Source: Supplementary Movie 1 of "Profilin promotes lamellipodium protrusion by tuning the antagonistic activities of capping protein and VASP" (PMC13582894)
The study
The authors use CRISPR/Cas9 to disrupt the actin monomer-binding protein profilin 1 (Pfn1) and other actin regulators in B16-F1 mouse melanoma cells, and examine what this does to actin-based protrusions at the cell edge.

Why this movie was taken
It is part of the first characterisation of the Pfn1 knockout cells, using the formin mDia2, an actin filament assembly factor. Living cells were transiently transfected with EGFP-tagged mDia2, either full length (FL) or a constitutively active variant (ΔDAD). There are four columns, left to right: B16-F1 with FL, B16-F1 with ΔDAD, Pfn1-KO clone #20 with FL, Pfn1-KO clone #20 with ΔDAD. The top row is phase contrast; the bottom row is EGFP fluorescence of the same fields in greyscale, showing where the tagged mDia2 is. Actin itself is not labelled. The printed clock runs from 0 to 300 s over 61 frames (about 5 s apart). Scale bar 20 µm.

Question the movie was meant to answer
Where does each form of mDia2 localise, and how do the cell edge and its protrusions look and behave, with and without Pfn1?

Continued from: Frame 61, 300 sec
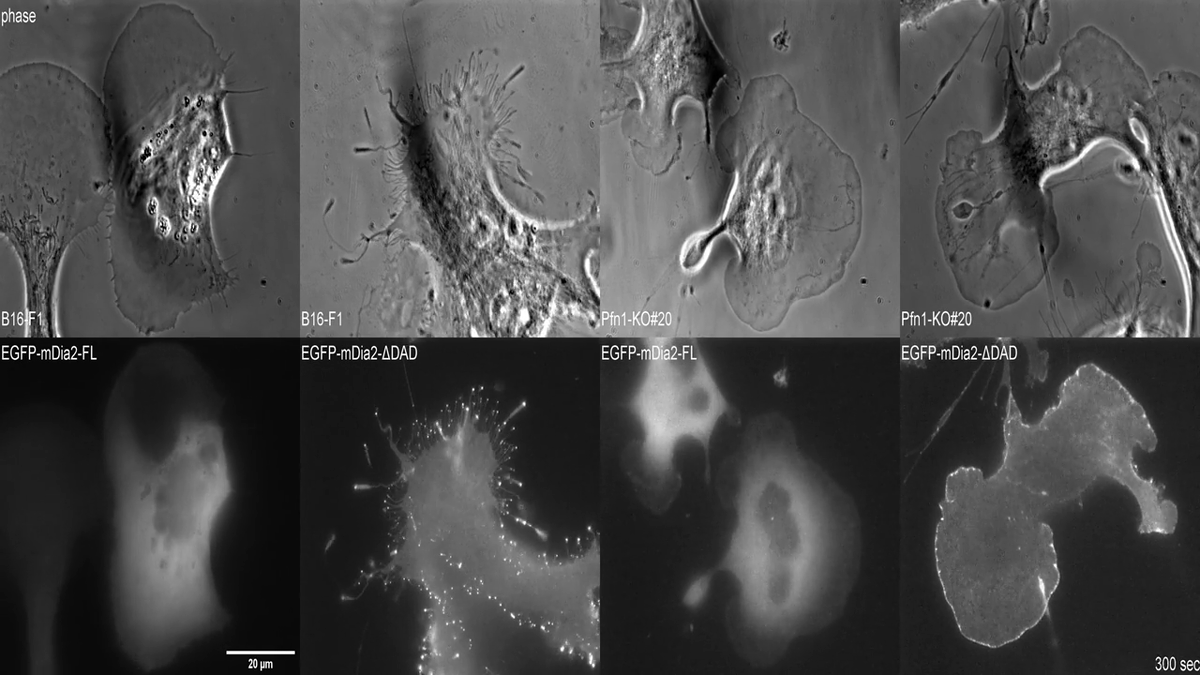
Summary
Full-length mDia2, probably held mostly autoinhibited, remains largely diffuse in both genotypes from 0 to 300 s. ΔDAD lacks the DAD brake. In the B16-F1 cell it stays at the tips of many filopodia, some of them thick clubs on thin stalks, as known for active mDia2 in these cells (PMC2229861). They tilt, swing and partly merge, and some clearly grow: one club pushes its tip from about 6 to 15 µm from its root, roughly 2 µm per minute, while many fine front filopodia hold their tips as the margin behind recedes. In the Pfn1-KO ΔDAD cell, formin lines broad lobes as beads without clear filopodia; the line in the cleft breaks into dots by about 160 s. The free end of its rounder lobe still advances by nearly 2 µm. The B16-F1 full-length lamellipodium advances by 3–6 µm on its free sides, the Pfn1-KO one by 0.3–2.6 µm. Active mDia2 can therefore stay at the membrane without Pfn1, but its protrusive output differs, probably because filament elongation is impaired: in vitro, profilin speeds elongation by mDia2 about tenfold (PMC5969902).

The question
The movie clearly answers localisation for these cells. Full-length mDia2 is mainly cytoplasmic with or without Pfn1, apart from a faint line on a ruffling lobe of a brighter Pfn1-KO neighbour. ΔDAD marks filopodial tips in B16-F1 and a beaded rim in the Pfn1-KO cell, already at 0 s and still at 300 s. Edge behaviour is answered for single cells: growing and swinging filopodia in B16-F1 ΔDAD, a slowly creeping smooth rim in Pfn1-KO ΔDAD, and lamellipodia in both full-length cells, slower without Pfn1. One main cell per condition, one clone and unlabelled actin leave generality and mechanism open here. Rescue is not in this movie; in the study's rescue movie, a Pfn1-KO cell given wild-type profilin shows tip-dotted ΔDAD filopodia, while the cells given polyproline- or actin-binding mutants mostly keep lobed edges.

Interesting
First, the dim B16-F1 neighbour advances roughly 10 µm in 300 s, faster than the brighter full-length cell beside it, and the two meet along a lengthening seam. High mDia2 expression might slow lamellipodia, or the cells may simply differ in polarity. The movement is clear but the cause is very uncertain. Edge speed could be measured against EGFP level in many cells, with EGFP alone as control.

Second, a thick strand spanning the concave side of the Pfn1-KO ΔDAD cell withdraws gradually from one end, visibly by 80–120 s, to a short remnant at 240 s and a rounded one at 300 s, leaving a thin thread. Its contents probably retracted toward the neighbouring side; it did not simply snap. It carries no obvious EGFP, so its owner is unclear, and I see no evidence for a Pfn1 link. Tether retraction could be compared across genotypes with a membrane marker.

Third, rim beads persist on scalloped points, while formin is lost from the cleft. Profilin also slows mDia2 dissociation from barbed ends in vitro (PMC5969902), so retention without Pfn1 may depend more on membrane anchoring than on growing filaments; membrane bending could also shape the points. Confidence is low. FRAP of ΔDAD at rim and filopodial tips, with labelled actin and adhesion markers, could test this.

